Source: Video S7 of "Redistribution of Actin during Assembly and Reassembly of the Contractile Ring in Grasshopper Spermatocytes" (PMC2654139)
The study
The authors use microneedle manipulation of the spindle and live fluorescence imaging of primary grasshopper (Melanopus femurrubrum) spermatocytes to study how actin is redistributed during cell division.

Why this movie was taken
It is one of the live recordings used to follow actin filaments during cytokinesis. One flattened spermatocyte, in culture under halocarbon oil, is seen at its midplane during furrow ingression. It was microinjected with trace amounts of Alexa 488-phalloidin (green, actin filaments) and Qdot 655-phalloidin (red, sparse photostable speckles on actin filaments, used as reference points); overlap looks yellow. No spindle manipulation is described for this cell. The spindle is unlabelled; the paper says it is flanked by a pair of green bundles containing autofluorescent mitochondria, so not all green signal is actin. Qdots tend to aggregate, so a large spot may be several Qdots. Single panel, 105 frames. Frame interval and total duration are not stated for this video, and no clock or scale bar is visible in the frames provided.

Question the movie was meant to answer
How are labelled actin filaments and their Qdot speckles distributed during furrow ingression, and do they move, and in which directions, relative to the furrow?

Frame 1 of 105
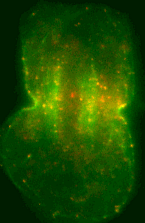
This primary spermatocyte is dividing in two, and its contractile ring has already begun to work. The ring is a belt of actin filaments beneath the equatorial membrane. In animal cells generally, RhoA, activated under the guidance of spindle midzone microtubules, promotes formin-driven actin assembly and myosin II activity there, and the resulting tension draws the membrane inward. Because we see the midplane, the belt is cut in cross-section at the two furrow tips. Both have indented the cell, though a wide cytoplasmic bridge still joins the future daughters. Alexa-phalloidin is strongest at these tips and thins along the cortex toward the poles, so filaments are already concentrated at the equator.

The unlabelled spindle probably occupies the dim central lane between two bright longitudinal bands. Autofluorescent mitochondria contribute to those bands, so their brightness cannot be read as actin alone. Qdot-phalloidin speckles, some probably aggregates, dot the cortex, the bands and the cytoplasm near the furrow, with fewer toward the poles.

The open question is how filaments reach and leave this equatorial zone: flow along the cortex, transport through the interior, or local assembly. Speckles can reveal movement, but one frame cannot. Phalloidin also stabilizes filaments, so trace dosing matters.

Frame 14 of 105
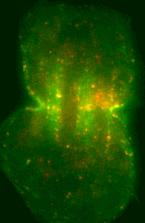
The contractile ring is constricting: both furrow tips have moved inward, the one beside the denser Qdot cloud somewhat further, and the cytoplasmic bridge has lost roughly a seventh of its width. Actin stays strongest at the tips, which sharpen into narrow notches as, presumably, myosin II slides ring filaments past each other and draws the membrane in.

On the upper daughter's cortex, on the side away from that cloud, a bright speckle and its neighbours creep toward the furrow, and speckles on the other visible stretches of cortex, in both daughters, also shift equatorward. Converging movement from both daughters fits filaments being pulled along the cortex toward the ring, though the surface is itself deforming and the shifts are still small.

Inside, Qdots now form a clearer transverse row level with the tips across both bands, and a longitudinal file in the lower daughter beside the furrow edges slightly toward the furrow plane. Filaments may be gathering at the midplane, but speckles entering focus could contribute. A large speckle in one band stays almost still, so not all labelled material is flowing; many polar speckles cannot be followed.

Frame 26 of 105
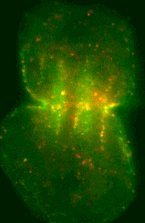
The ring keeps constricting at nearly the same pace: the bridge between the furrow tips loses about another seventh of its width, more of it from the tip beside the Qdot cloud than from the opposite one. Phalloidin stays concentrated at both tips.

The cortex keeps converging on the ring. Speckles shift toward the furrow on the lower daughter's cortex opposite the cloud and on the upper cortex beside it, and more slowly on the remaining arcs, so the equatorward movement is shared by both daughters.

The interior is being squeezed too. The flanking bands draw together and the central lane narrows by about a quarter, so the ingressing furrow is probably compressing the spindle midzone into a tighter bundle. The large speckle flagged earlier as nearly still shifts toward the spindle axis with its band and slips only slightly away from the furrow plane, which looks like passive displacement. The longitudinal file in the lower daughter moves inward with the nearby tip and also a short way toward the furrow, perhaps towed by the same tension that draws that tip in.

A second Qdot file brightens along the lane's edge, through gathering or refocusing, while the cloud becomes sparser.

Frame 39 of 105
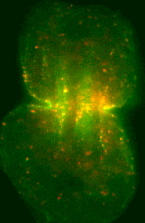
The ring constricts by roughly another eighth of the bridge width, but the leading side has switched: the tip beside the Qdot cloud slows to about a third of its former pace, while the opposite tip keeps advancing as before. The flanking band on that opposite side shifts inward with it, consistent with the furrow compressing the spindle midzone.

The clearest movement is cortical. On the upper cortex opposite the cloud, a row of speckles moves together toward the furrow, with the nearest ones rounding the shoulder into the narrowing cleft while those behind follow, some bunching into a cluster. Several speckles share one direction and cover more distance than the tip itself, so this is probably cortical flow, with bending adding only part.

Interior speckles do not share that direction. The large reference speckle makes one small step away from the furrow plane and then stays put. The longitudinal file in the lower daughter, which had been edging toward the furrow, reverses as the cloud-side tip slows and drifts poleward, thinning at its furrow end. Along the central lane, the other file appears to shorten toward the equator, merging with the midplane row; transport along unlabelled microtubules or refocusing could look similar. The cloud beside its tip becomes dense again.

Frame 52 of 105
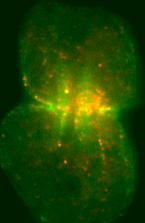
The contractile ring slows without stopping. Its tips narrow the bridge by about 7 percent, roughly half the preceding rate, and Alexa-phalloidin still marks both strongly, so filaments persist in the ring; compressed midzone and organelles may be resisting it, or actomyosin tension may have eased.

The cortex keeps moving. On the upper cortex opposite the cloud, a bright speckle cluster travels steadily toward the furrow, faster than both the tip and the leading speckle ahead of it, so the gap between the speckles shrinks. That fits a network being compressed as it converges on the ring. Speckles on the other side of the upper cortex also shift toward the furrow, though many there are dim.

Inside, Qdots build up in the flanking band beside the cloud, mostly on the upper-daughter side of the furrow plane. The equatorial zone's share of all Qdot signal hardly changes, so this is mainly material being crowded into a narrower bridge, perhaps among mitochondria, more than net delivery.

The longitudinal file in the lower daughter continues its slow poleward drift and loses its furrow-end speckles, so this material is not feeding the ring. The reference speckle stays nearly still. The file along the central lane keeps its poleward end in place, so its apparent shortening toward the equator has not continued.

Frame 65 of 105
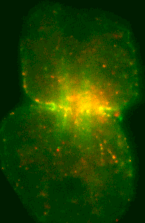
The contractile ring creeps inward at about the same slow pace, its tips keeping their phalloidin and narrowing the bridge by some 7 percent, nearly all from the side opposite the Qdot cloud, while the interior is still being rearranged. Qdot signal from the crowded flanking band now spreads across the central lane on the upper-daughter side, almost joining the two bands. Probably mitochondria and labelled filaments are packing against the compressed midzone, although blur from other depths may add to it. The reference speckle, long nearly still, shifts toward the furrow plane and dissolves into this patch.

In the lower daughter, the longitudinal file creeps further poleward. A second, oblique file of speckles beside it appears, probably by coming into focus, and moves away from the furrow toward the cortex. The study's own close-up of this filament (its Video S10) is labelled as actin leaving the ring; here the retreat is plain, but its earlier stay inside the ring is not seen.

On the upper cortex opposite the cloud, the speckle cluster and the one ahead of it keep moving toward the furrow, extending a flow already sustained over many frames. Actin thus approaches the ring along the upper cortex while labelled filaments retreat from it in the lower cytoplasm.

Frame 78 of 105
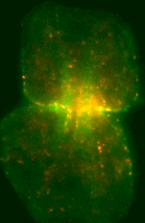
The contractile ring keeps creeping inward, narrowing the bridge by only a few more percent, mostly at the tip opposite the Qdot cloud. Beside the cloud, the daughters' membranes appear to draw together behind the tip, where phalloidin now lines a longer cleft.

The cortical flow is now clearest on both sides of the upper daughter. Opposite the cloud, speckles move toward the furrow while the furrow plane stays put; one then fades. Beside the cloud, a string of cortical speckles slides toward the furrow about twice as far, although the tip there barely advances. Filaments therefore converge even where the furrow is not deepening, so membrane ingression alone does not carry them; they may pile up along the cleft.

Labelled filaments, perhaps with mitochondria, now form two clearer longitudinal files bordering the compressed midzone in the lower daughter. One was already there; the other sharpens in place, so gathering and refocusing both remain possible. The lane between the bands partly reappears, so their earlier near-joining was probably temporary or focal.

Farther into the lower daughter, the older file clusters and continues poleward, while the oblique one, after moving further from the furrow, fades. Movement thus still differs between cortex and interior.

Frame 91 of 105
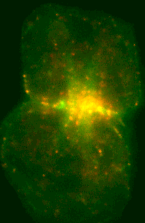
The view changes abruptly between frames 84 and 85, in one step: the tip opposite the Qdot cloud jumps inward, the midzone looks suddenly more packed, and speckles throughout the cell change together. A focal shift, a skipped stretch of time or both could do this. Before and after the jump that tip advances at its earlier slow pace and the cloud-side tip barely moves, so most of the bridge's apparent loss of roughly an eighth cannot be read as faster constriction.

After the step, labelled material fills most of the central lane, and the two lower-daughter files appear as a few speckles near its edge. Filaments and mitochondria may be crowding together, but the shortening of the files coincides with the jump and does not show equatorward transport.

On the lower daughter's cortex beside the cloud-side tip, an oblique beaded streak is present from frame 85 on, suggesting a filament bundle that this new plane reveals. It hardly moves, so it is not visibly feeding the ring.

Upper-cortex speckles beside the cloud keep sliding toward the furrow until the jump. After it, a speckle bright near the furrow on the opposite side holds its place, as does its neighbour, so the equatorward flow pauses. The older file in the lower daughter still edges poleward.

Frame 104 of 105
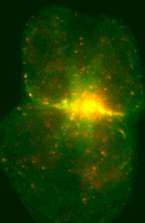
The contractile ring tightens a little more, again mainly from the side opposite the Qdot cloud. There the strongly phalloidin-labelled tip moves toward the spindle axis at a steady pace. On both sides, phalloidin and Qdots line a thinner, more continuous cleft, probably where the daughters' cortices are pressed together behind the tips. The crowded midzone grows somewhat brighter without measurably shrinking, consistent with filaments and mitochondria packing into a narrowing bridge, though focus could add to it and its core is too bright for its structure to be resolved.

On the upper cortex opposite the cloud, the speckle nearest the furrow moves steadily around the shoulder toward it while its neighbour nearly holds. After the earlier pause, equatorward movement has resumed here, now local to the shoulder, with cortical bending contributing. The upper cortex beside the cloud shows little net movement. The beaded streak beside the cloud-side tip shortens and shifts outward, so it still does not visibly feed the ring.

A bridge remains at this point, and no separation of the daughters is seen. Filaments are concentrated at the equator; the cortical movements that can be followed run toward the furrow, while interior speckles share no single direction.

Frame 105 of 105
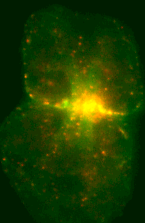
The contractile ring does not measurably advance over this single frame step. Both phalloidin-rich tips and the clefts behind them hold their places, and the packed midzone stays about the same size, so the movie ends with the daughters still joined and the furrow ingressed but incomplete.

The step does show how differently speckles persist. Those on the upper cortex opposite the cloud and along the clefts remain recognizable, with shifts too small to count as flow, as expected if they sit on filaments held in a cortical network. Many interior speckles, especially in the lower daughter, appear, vanish or rearrange at once, about as much as between the frames just before, so this is their ordinary behaviour. They are probably on loose filaments or aggregates moving through the focal plane, so interior paths reconstructed over longer gaps deserve caution.

The beaded streak beside the cloud-side tip looks slightly longer again, a change within its usual frame-to-frame flicker, so neither growth nor disassembly can be read from it.

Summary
This spermatocyte divides by tightening an equatorial actin ring, probably powered by myosin II (unlabelled). The frame interval is unknown, so times are frame numbers. At frame 1 both phalloidin-rich tips had already indented the cell. By frame 26 the bridge had lost over a quarter of its width, led by the tip beside the Qdot cloud. That tip then slowed sharply, while the opposite one kept advancing and led from there on. Constriction decelerated without stopping (about 7 percent of bridge width per interval, frames 39–78). A jump at frames 84–85, from refocusing or skipped time, exaggerates the later narrowing. 

As the furrow deepened, Qdot-labelled material crowded the equatorial interior, spreading across the central lane by frame 65 and appearing as a compact mass after the jump. The equatorial share of Qdot signal rose little before it, so squeezing into a narrower bridge probably explains most of the crowding. At frame 105 the bridge was about half its initial width or less, but the daughters remained joined.

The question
Distribution is clear: labelled filaments are enriched at both tips throughout, with Qdots crowded at the equator and along the clefts. Movement has a direction on the cortex: speckles slide toward the furrow from both daughters early (frames 1–26) and along the upper cortex through about frame 84, with a pause around 85–91. Opposite the cloud, a cluster moves about twice as fast as the tip and closes on speckles ahead of it, so bending alone is not enough. Interior material differs: one lower-daughter file edges toward the furrow until about frame 26, then drifts poleward; an oblique file retreats at frames 58–72. The study's Video S10 is a close-up of this cell (frames 60–72) labelled as actin leaving the ring. So filaments move both ways. No speckle is seen crossing into the ring unambiguously, and local assembly is untested. Flow may not be essential: in worm embryos rings form and close with strongly reduced flow (PMC7546906).

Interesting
First, cortical flow outlasts ingression: beside the cloud, upper-cortex speckles still slide furrowward at frames 65–84 while that tip barely moves. Filaments may pile up along the cleft or turn over there. I am fairly sure of the movement, not its fate. Test with photoactivated actin and myosin II inhibition.

Second, the lower-daughter file reverses just as the cloud-side tip slows, near frame 26. Ring tension may have towed it until it came loose, or the timing is coincidence. Confidence is moderate. Test by laser-cutting the ring while tracking files.

Third, a dense Qdot-rich mass forms within the bridge. It could be actin trapped with mitochondria against the midzone, or free Qdot aggregates. Its identity is uncertain. Test with a mitochondrial dye, unbound-Qdot controls and z-stacks.

